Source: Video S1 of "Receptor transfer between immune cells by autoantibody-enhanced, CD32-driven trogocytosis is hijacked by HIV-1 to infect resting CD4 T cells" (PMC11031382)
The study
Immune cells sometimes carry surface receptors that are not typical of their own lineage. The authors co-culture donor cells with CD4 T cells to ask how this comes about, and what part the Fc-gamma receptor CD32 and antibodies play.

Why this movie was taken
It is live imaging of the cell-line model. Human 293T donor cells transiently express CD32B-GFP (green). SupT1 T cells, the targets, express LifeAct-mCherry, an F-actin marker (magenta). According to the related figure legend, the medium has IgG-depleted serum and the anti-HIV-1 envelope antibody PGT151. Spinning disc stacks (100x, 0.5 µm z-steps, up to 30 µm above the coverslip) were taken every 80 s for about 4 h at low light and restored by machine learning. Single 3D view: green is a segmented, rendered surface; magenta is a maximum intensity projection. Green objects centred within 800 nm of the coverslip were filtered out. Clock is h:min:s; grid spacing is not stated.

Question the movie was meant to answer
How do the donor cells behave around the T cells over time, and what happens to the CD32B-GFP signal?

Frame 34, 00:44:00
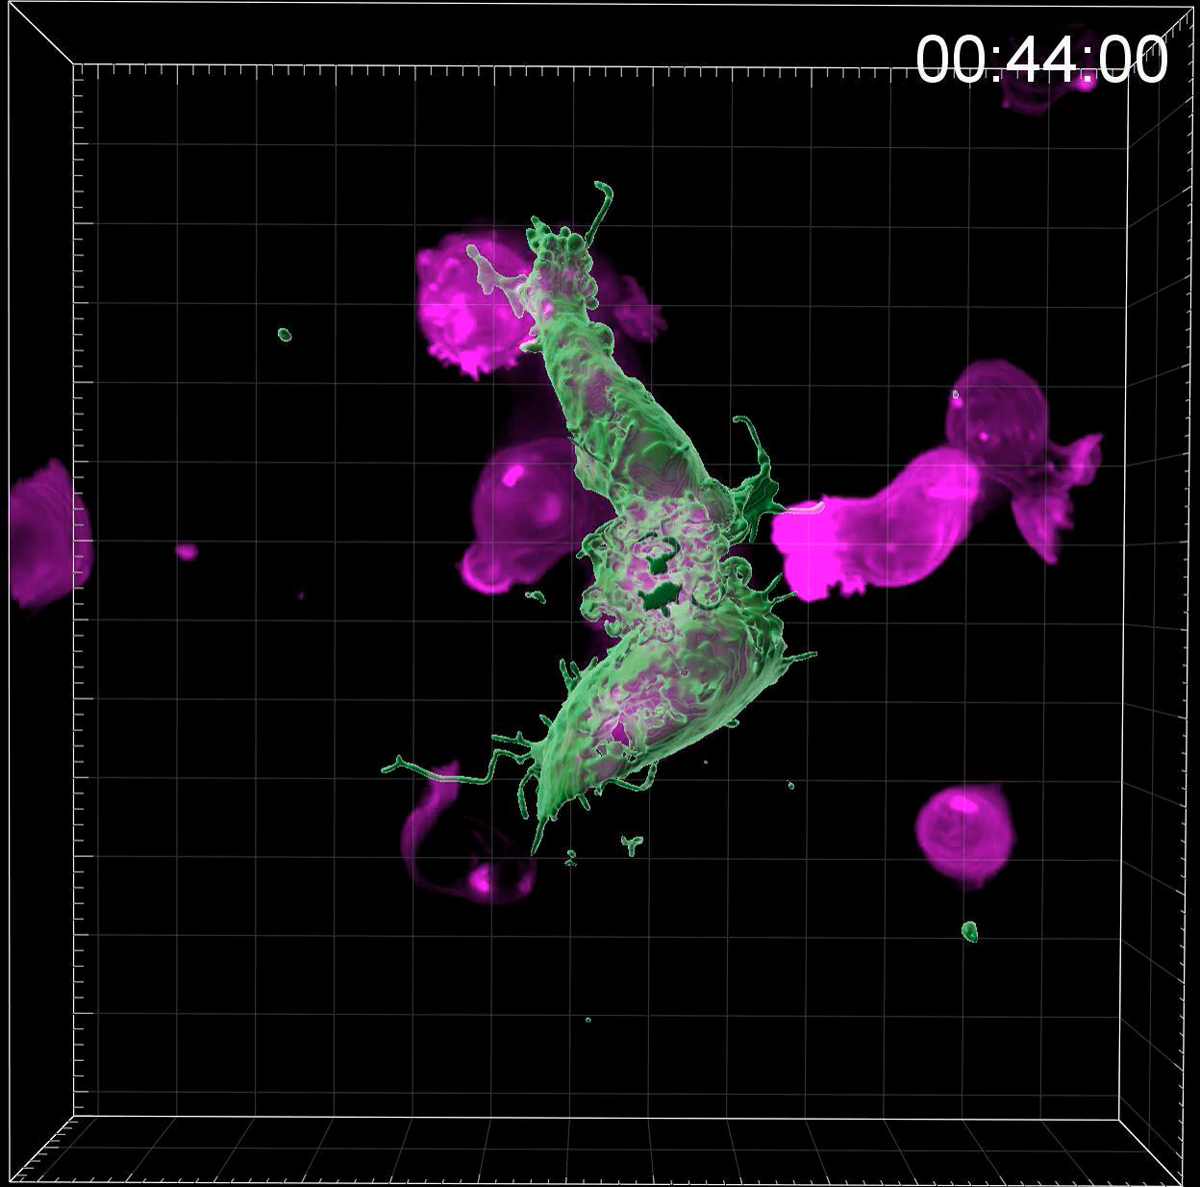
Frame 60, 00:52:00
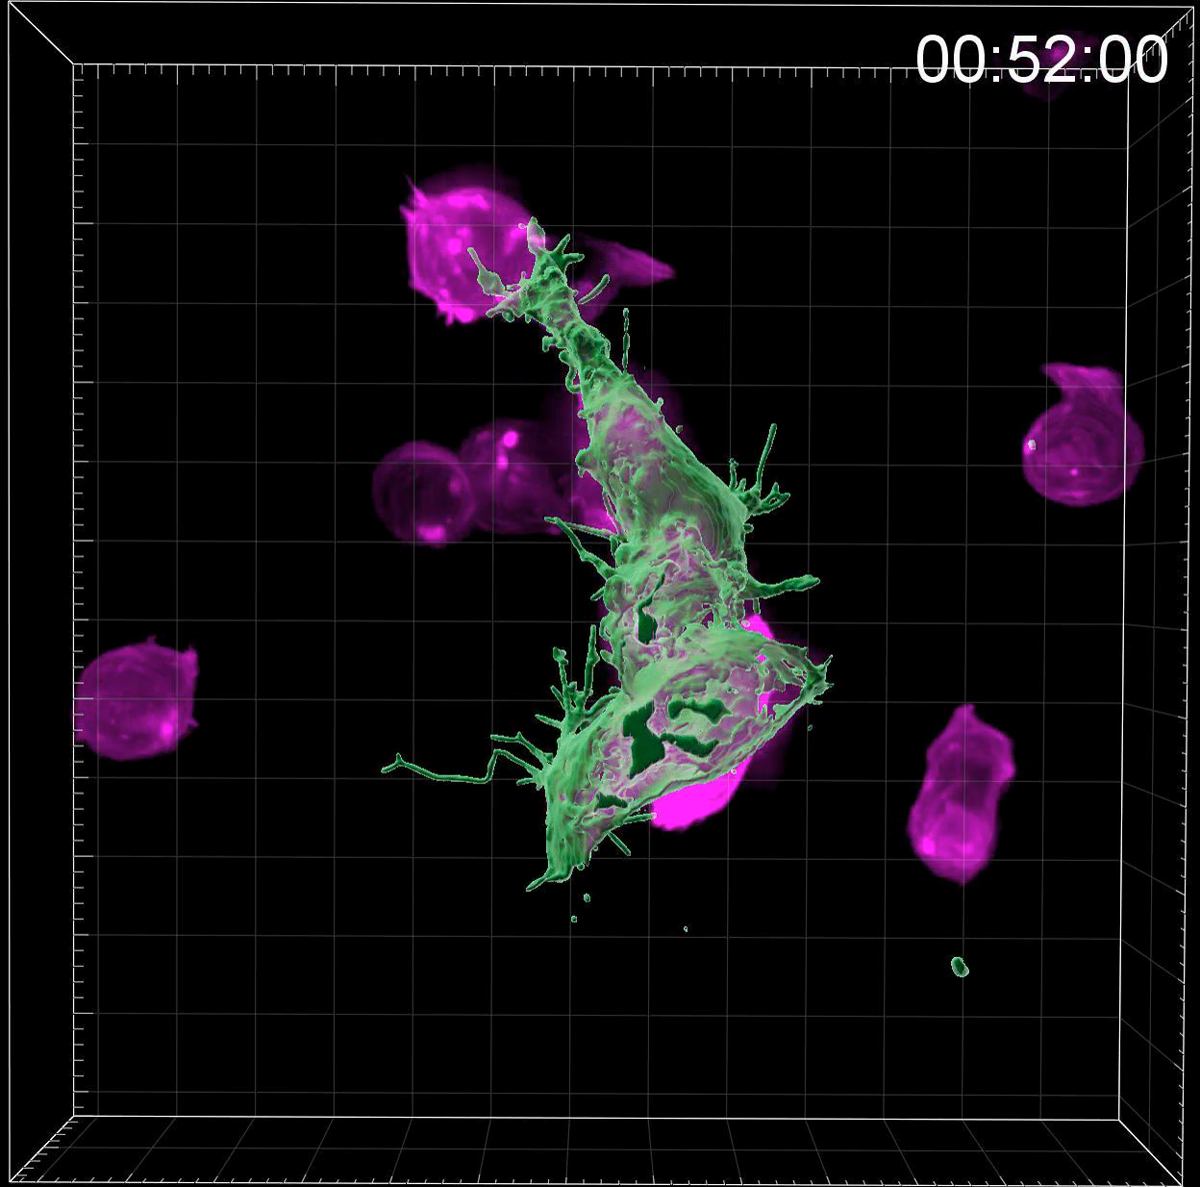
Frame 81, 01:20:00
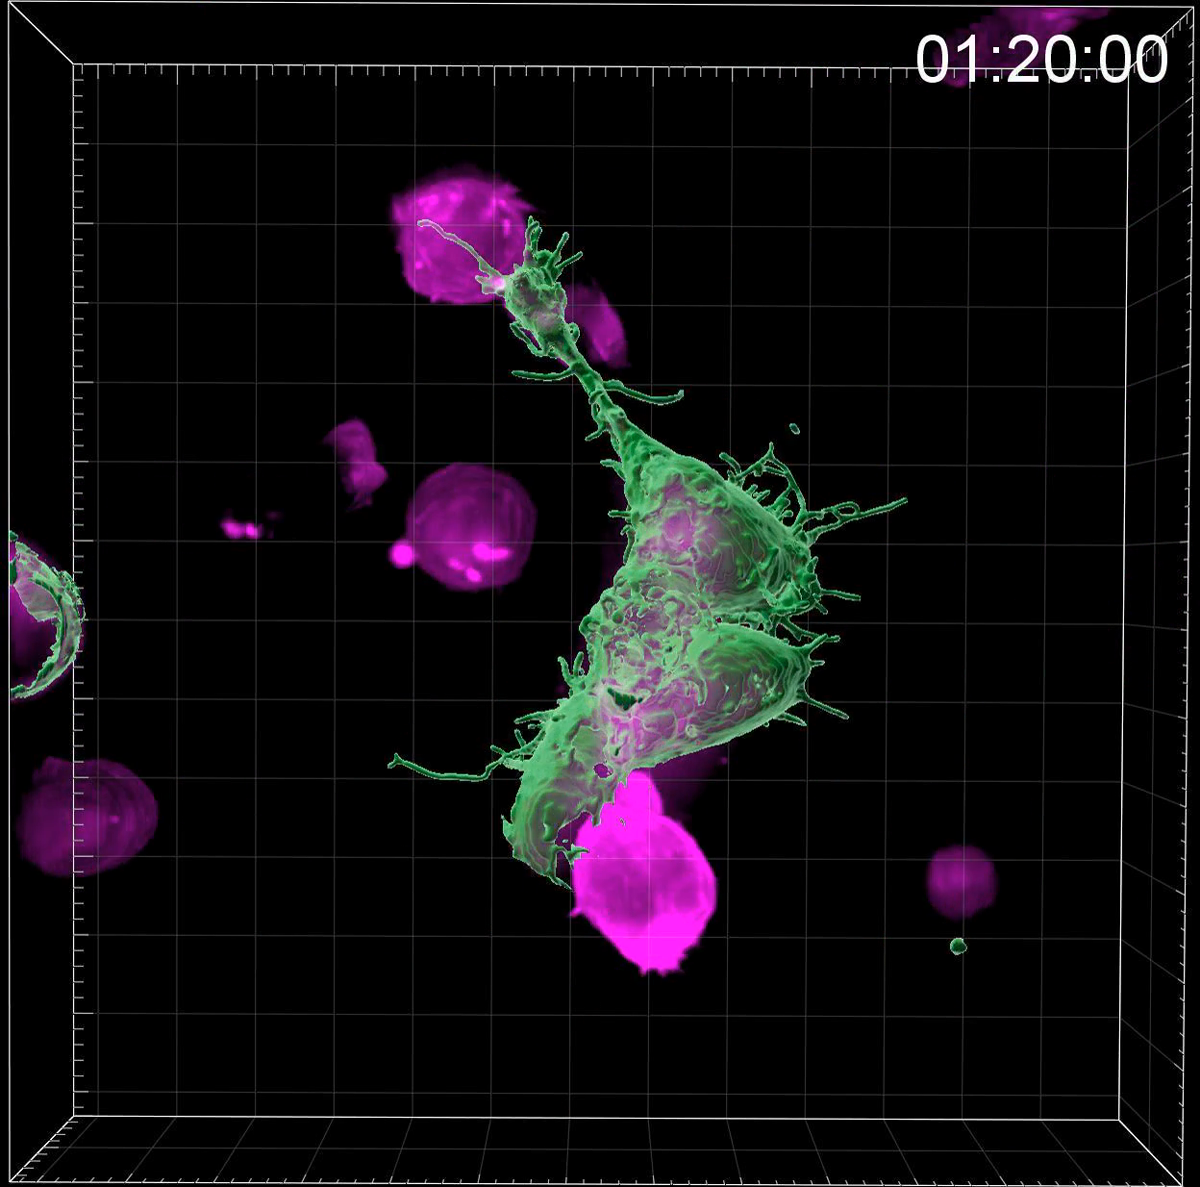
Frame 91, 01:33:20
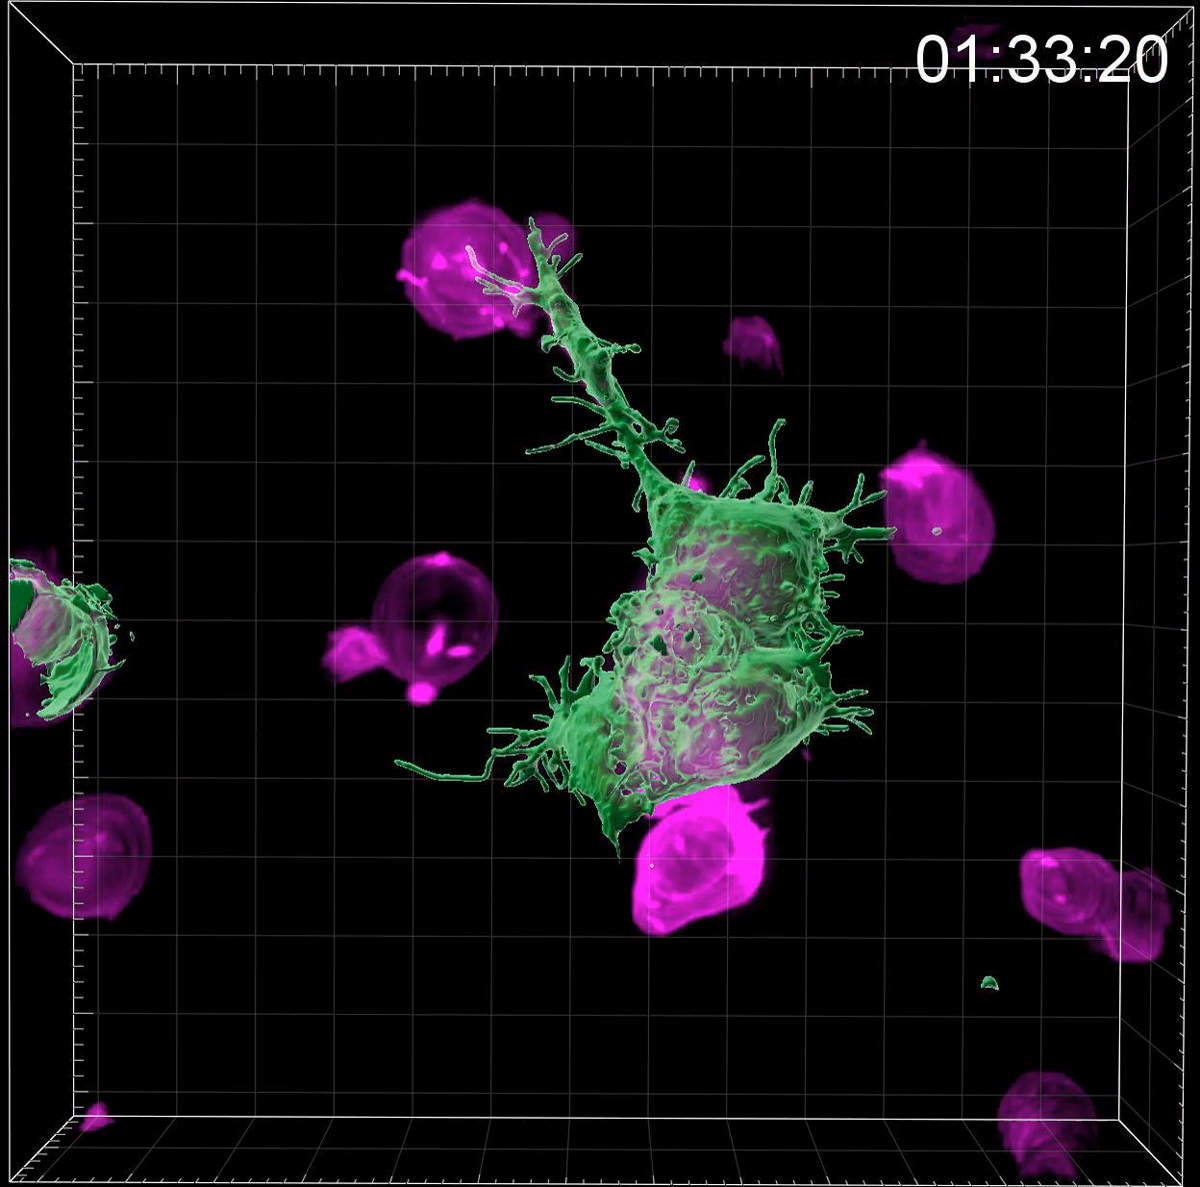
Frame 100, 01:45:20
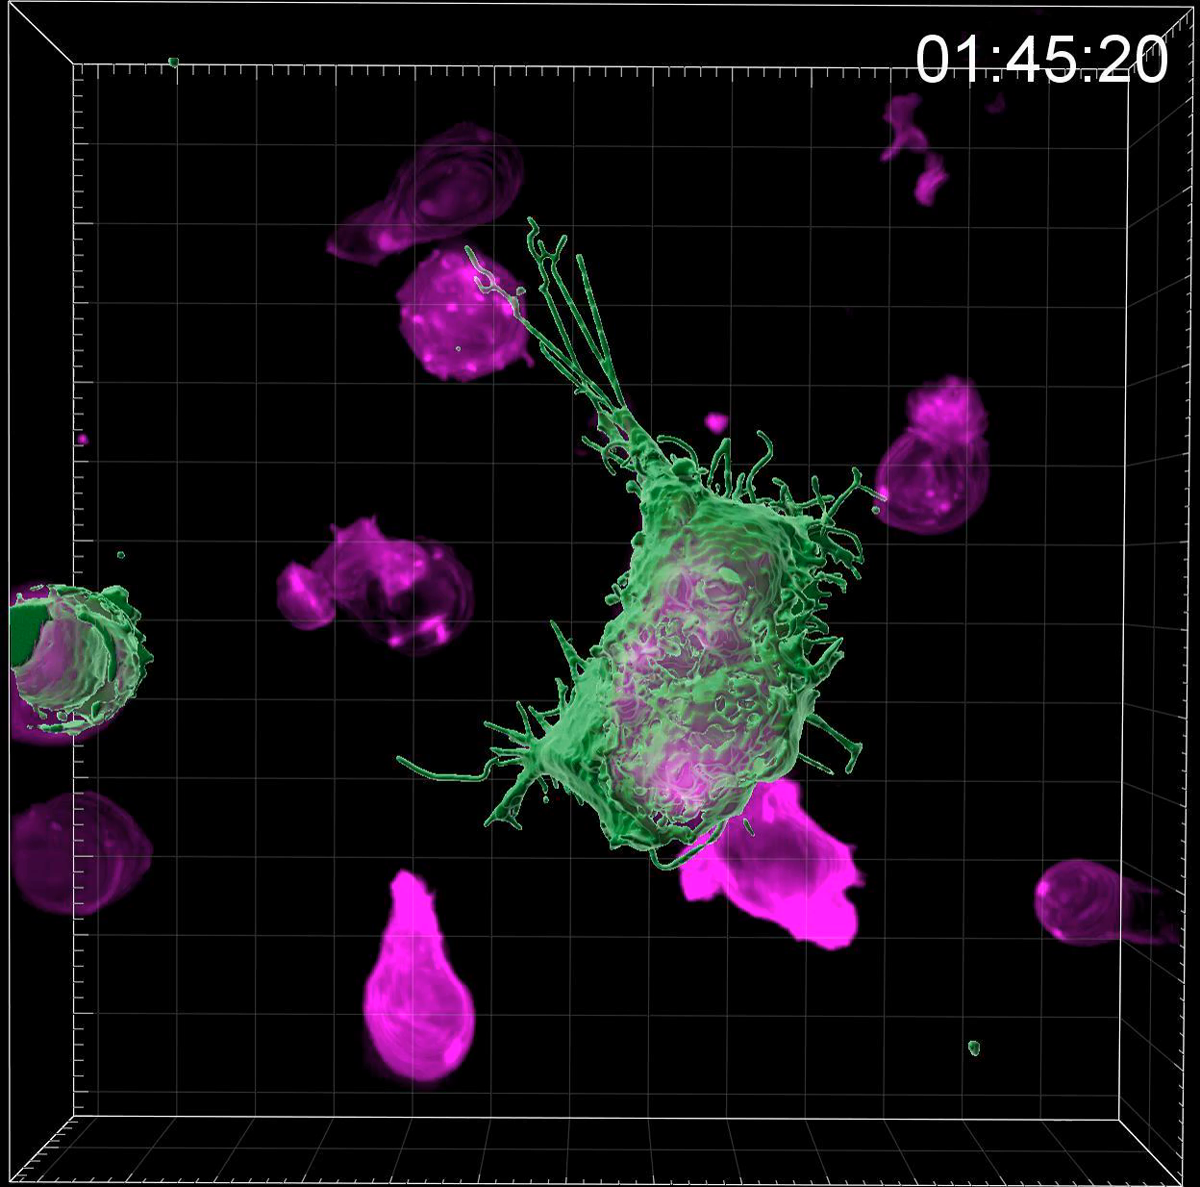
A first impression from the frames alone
Hours of broad contact leave little detached receptor, whereas the best-supported capture occurs at one thin thread. Frames: the migrating T cell slides along, under and between the donor bodies from 0:44 to about 4:01, yet only tiny specks are seen on it, mostly after its first filopodial contact. The first T cell gains its clearest speck at a single drawn-out thread tip. Inference: contact geometry may matter more than contact area or duration, because a thin tube has little membrane to cut and concentrates tension. This is a small, uncontrolled comparison, and overlap hides specks during broad contact.

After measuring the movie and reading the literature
Thin threads beating broad contact: plausible, untested
All four receptor transfers marked by the authors come after contact that includes thin donor protrusions, and one T cell keeps such a dot for over an hour, but contact type, contact history and visibility are mixed, so the movie cannot show that thin threads work better than broad contact.

What cannot be tested comes first. This movie has no unprojected stacks, no thread-suppressed donors and too few T cells to compare transfer with contact area, time or shape. The second movie enlarges one event from the same field.

Both scenes are real. An upper-left T cell is drawn away from a donor thread. A dot about 1 µm wide looks separate at about 2:43, rejoins, separates again at 2:52 and, after further brief touches, stays on the T cell. It is found in 55 of 58 later frames. A bright motile T cell lies along and between the donors from about 0:44 to 4:01 and shows sparse dots. Its identity while hidden is inferred.

Several measurements favour the first reader. When the body-contact cell is partly clear, dots appear in 9 of 22 frames, are usually smaller (median 23 against 55 pixels), and do not last. Filopodia touch it then too, so no dot can be credited to broad contact alone. All four transfers marked by the authors follow contact that includes thin protrusions, or a thread very close by in one case. The first appears 80 seconds after a filopodium touches, which suggests hours of contact are not required, although the dots sit at the far end of the cell.

The comparison still does not isolate geometry. The thread cell was touched by many threads from the start and by a thick arm for about an hour, with nearly three hours of contact in all. It already carried a smaller separate dot as the arm thinned. A further T cell brings a similar dot from outside the view. The fourth transfer is on a different cell that had also crossed the donor margin. Visibility is unequal: visible bright area near the body-contact cell varies from about 530 to 11,800 pixels, and green objects centred within 800 nm of the coverslip were removed.

The paper reports deposition after both short and long contacts, emphasises nanoprotrusions, and shows this thread-side dot in Figure 2G. A review proposes that pulling cuts protrusion tips.

Verdict: protrusion-linked deposition is seen, in 4 of 4 author-selected events in one field, and is published. That thin geometry matters more than area or duration is plausible but untested, and its mechanism is unmeasured.

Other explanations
1. Thin geometry favours capture (about 25%). For: 4 of 4 marked transfers include thin protrusions; #1 appears within 80 s of first filopodial contact and #2 within minutes of a thread nearby, so long contact seems unnecessary; cell A shows few lasting dots. Against: only 1 of 4 is a followed tip separation, that cell also had broad contact, events are author-selected, and tension is unmeasured.
2. T cell differences, such as antibody or envelope level or motility (about 12%). For: cell 1 is sessile, cell A motile and brighter. Untestable here.
3. Tip dot is only a break in the thresholded surface (about 3%). For: it rejoins several times. Against: it stays with the moving T cell to frame 245.

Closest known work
Nearest opened: PMC11031382 (source). Same: protrusions and short contacts deposit CD32B patches in this very movie. Left as new: only the untested claim that thin geometry outweighs contact area or time.
PMC11257967 (opened, passages): review; tips may be fragile and pulling on contact with neighbours is considered to drive tip scission. Differs: mostly actin protrusions and vesicles, no FcγR transfer comparison in what I read.
PMC11838726 (opened, passages; preprint): low target cortical tension favours antibody/FcγR trogocytosis. Differs: the FcγR cell takes membrane.
PMC10764289, PMC10523461, PMC10585809: search entries only, not opened; Ror2 on cytonemes, and filopodial tip vesicles.

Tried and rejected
Automatic counts of small green objects: contaminated by axis ticks, filopodium pieces and donor edge; only visually checked objects kept. My first reading counted transfer #1 as a body-contact dot; rejected, because it follows a filopodial touch. My first separation time of frame 169 was corrected: a separate-looking dot exists at 143-144. mmc4 as a replicate: rejected, same event. Transfer #4 on the long-contact cell: rejected, it is on cell B.

